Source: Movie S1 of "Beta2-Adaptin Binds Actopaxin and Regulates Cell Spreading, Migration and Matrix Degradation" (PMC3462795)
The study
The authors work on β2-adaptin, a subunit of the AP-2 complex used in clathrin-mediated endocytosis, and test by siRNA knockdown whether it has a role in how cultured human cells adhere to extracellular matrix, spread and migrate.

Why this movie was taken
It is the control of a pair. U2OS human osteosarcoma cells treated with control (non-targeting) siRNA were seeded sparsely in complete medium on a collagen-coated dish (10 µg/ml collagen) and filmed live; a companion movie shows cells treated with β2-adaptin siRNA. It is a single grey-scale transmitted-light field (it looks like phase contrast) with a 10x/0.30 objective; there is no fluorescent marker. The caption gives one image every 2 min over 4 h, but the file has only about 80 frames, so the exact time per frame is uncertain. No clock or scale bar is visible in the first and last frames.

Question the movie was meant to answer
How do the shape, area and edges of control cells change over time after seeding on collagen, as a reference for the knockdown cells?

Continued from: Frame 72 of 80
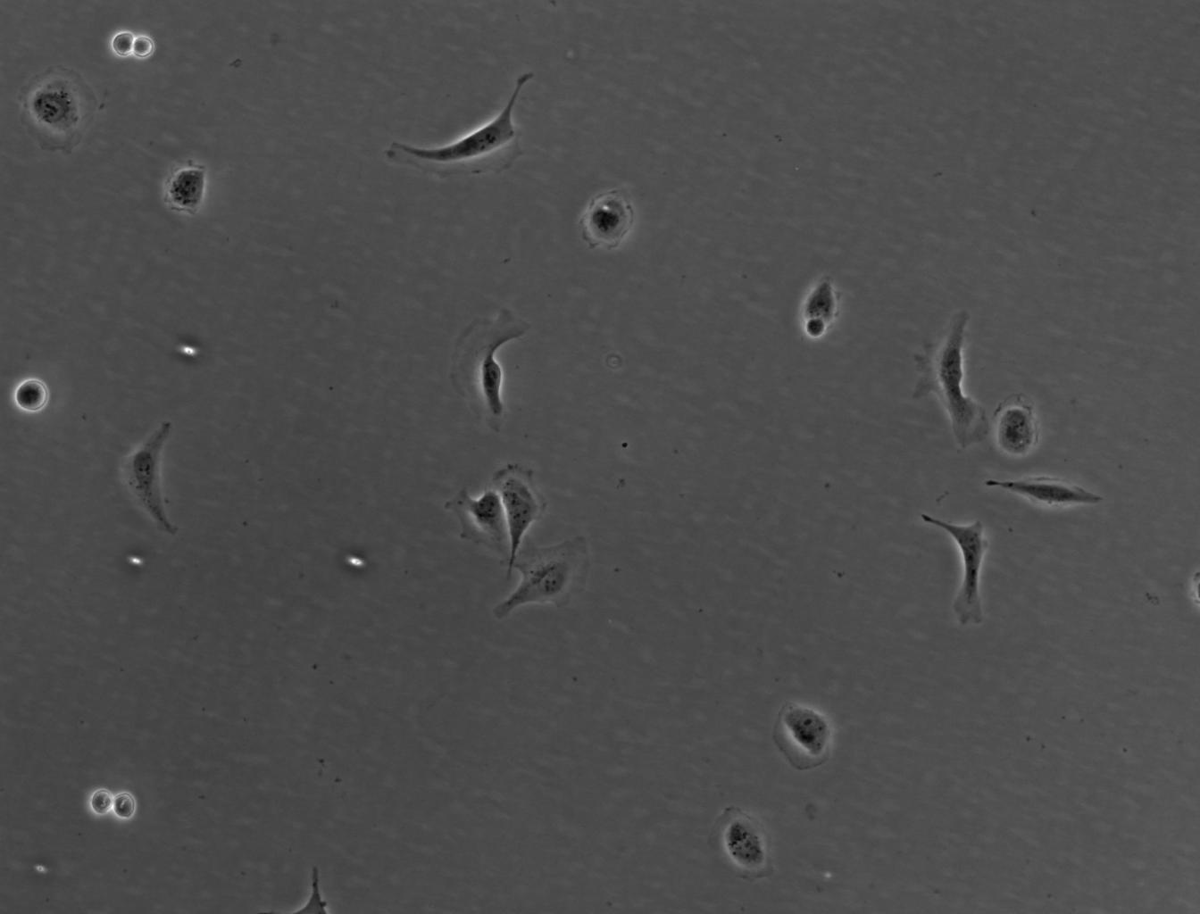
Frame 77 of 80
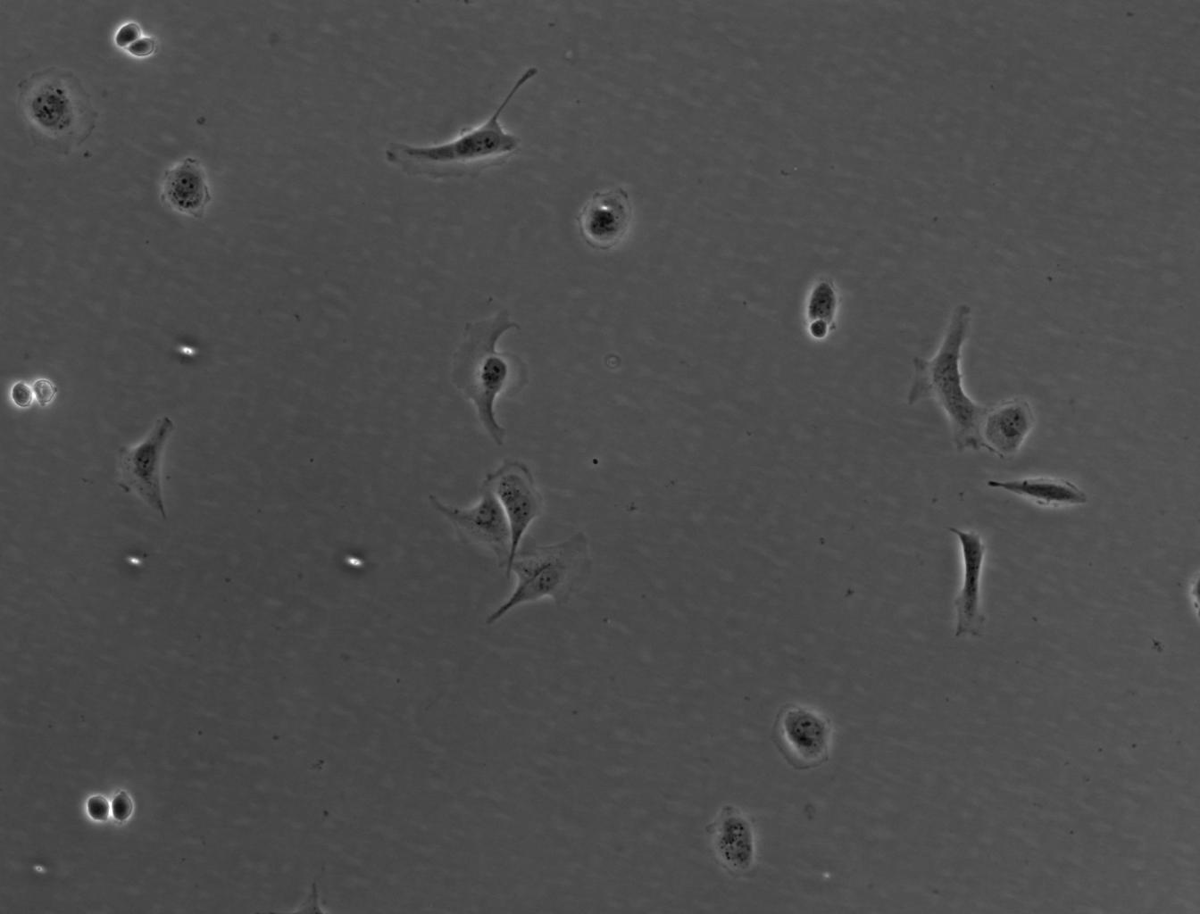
The far-left cell divides, confirming that its rounding was mitotic. It stays a single sphere until it lengthens slightly, then becomes two equal, touching daughters in the last step, consistent with fast actomyosin ring constriction. The two older daughter pairs go from round to oval and press together along a flatter interface. The lower-left pair also puts out small points and knobs that change position from frame to frame, probably brief blebs or first attempts at reattachment. Both pairs remain compact and haloed, so real respreading has not begun.

The long-tailed spindle completes most of its rear release: its tail withdraws into the body as the front edges downward, giving a straighter, shorter cell. The central cell reverses again, refilling its hollow right flank with a rounded lamella late on and pushing a point toward the cells below. The upper-central cell thins its upper-right arm to a strand, probably under contraction against a tip adhesion that still holds.

The compact cell in the right-hand cluster meets the broad cell and re-flattens into a polygon, though contact need not be the cause. The cell above the pair draws its leftward protrusion into a long point.

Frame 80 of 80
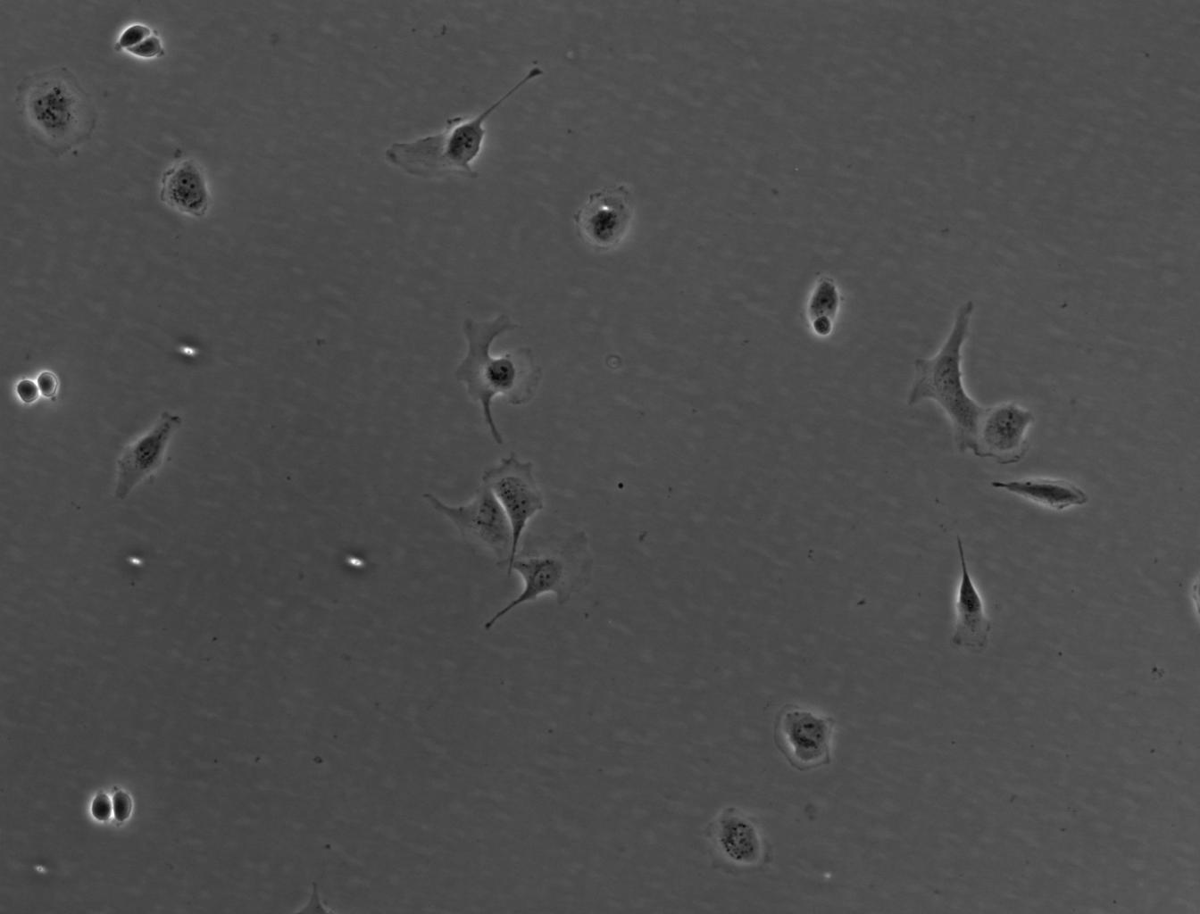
Rear release now drives the fastest shape changes, with protrusion taking over elsewhere on the same cells. The spindle below the far-left daughters loses its lower tail within one step, briefly has a rounded end, then extends a new tapered process down and left. Stored actomyosin tension probably snapped the tail adhesions. The long-tailed spindle hollows its rear into two prongs, keeps only one as a thin tail, and broadens its leading lamella, so its rear release is stepwise and still incomplete. The upper-central cell draws in its right corner and compacts its body while its left lamella widens; the thin arm's dark tip holds, again suggesting a persistent adhesion. The pair's right member hollows an edge and thins its lower-left process into a long tail.

The central cell keeps expanding its right lamella, continuing its reversal. The topmost and lower-left daughters both carry small, dark-tipped outer points, possibly the first reattachment after mitosis, while the far-left pair stays compact. The skirtless cell remains beside its neighbour, unspread.

These controls end as a mixture of discoid, polarised and newly divided cells whose edges remain highly dynamic.

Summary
These U2OS cells attach to collagen, spread as discs, then break symmetry. Known integrin, Rac–Arp2/3 and actomyosin pathways probably drive this, but no molecule is labelled. Timing is uncertain: 80 frames over 4 h gives about 3 min per frame, while 2-min intervals give about 160 min in total.

At frame 1 the cells range from refractile spheres to flat discs, and by frame 11 most have a wider lamella or a flatter body. From about frame 8 the earliest spreaders lose their symmetry, and by frame 39 there are stars, spindles and fan-and-tail cells. Fronts and rears then repeatedly switch: the central cell reverses several times, and the cell above the pair repeatedly makes and loosens contact. One spindle in the right-hand cluster migrates with its tail anchored, releasing it stepwise from about frame 70. Three cells round up from about frame 59 and divide between frames 66 and 77, and chromosome-like bars are visible in at least two of them. Several others stay discoid to the end.

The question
The movie answers it clearly in kind but only partly in quantity. Control cells flatten and widen early (frames 1–11), with uneven rims of ruffles or blebs. Many then become angular or elongated, with inward-bowed edges, pointed tips and broad lamellae (frames 18–39). Later changes in the polarised cells are mainly redistribution: lamella opens on one side while another retracts (frames 48–80). Area gain in the persistent discs is substantial but differs in pace: the isolated cell low in the field roughly doubles its outline by frame 11 and then levels off, while the large disc at upper left roughly doubles gradually over the whole movie. Dividing cells lose area sharply; the topmost loses about 40% of its outline on rounding. With no scale bar, exact timing or replicate fields, I cannot give absolute areas or rates. The movie alone says nothing about β2-adaptin; that needs comparison with the knockdown companion.

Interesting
1. The three cells that divide were all bright, barely spread spheres at frame 1, and none became strongly polarised. Cell-cycle stage may therefore affect spreading, and mitotic rounding could bias area measurements. The divisions are clear, but the link is weak: two other bright cells at frame 1 spread into discs without dividing, and in the knockdown companion a strongly elongated cell rounds up and divides. A FUCCI reporter or synchronised cells would test it.

2. Tail tips outlast the cell's changes in direction: the long-tailed spindle's tip stays put through frames 48–69, and the upper-central cell's dark-tipped arm barely shifts from about frame 50 to frame 80. Slow adhesion disassembly may limit migration. I am fairly sure of the anchoring, but not its cause. Paxillin and clathrin/AP-2 imaging, with myosin inhibition, would test it.

3. Some cells, such as the large disc at upper left, stay round throughout while others polarise on the same collagen, so a cell can keep gaining area without breaking symmetry. Differences in contractility or in adhesion number could explain this. The difference is clear, its cause a guess. Traction-force imaging, Rho-activity reporters and longer filming would show whether it is delay or a stable state.

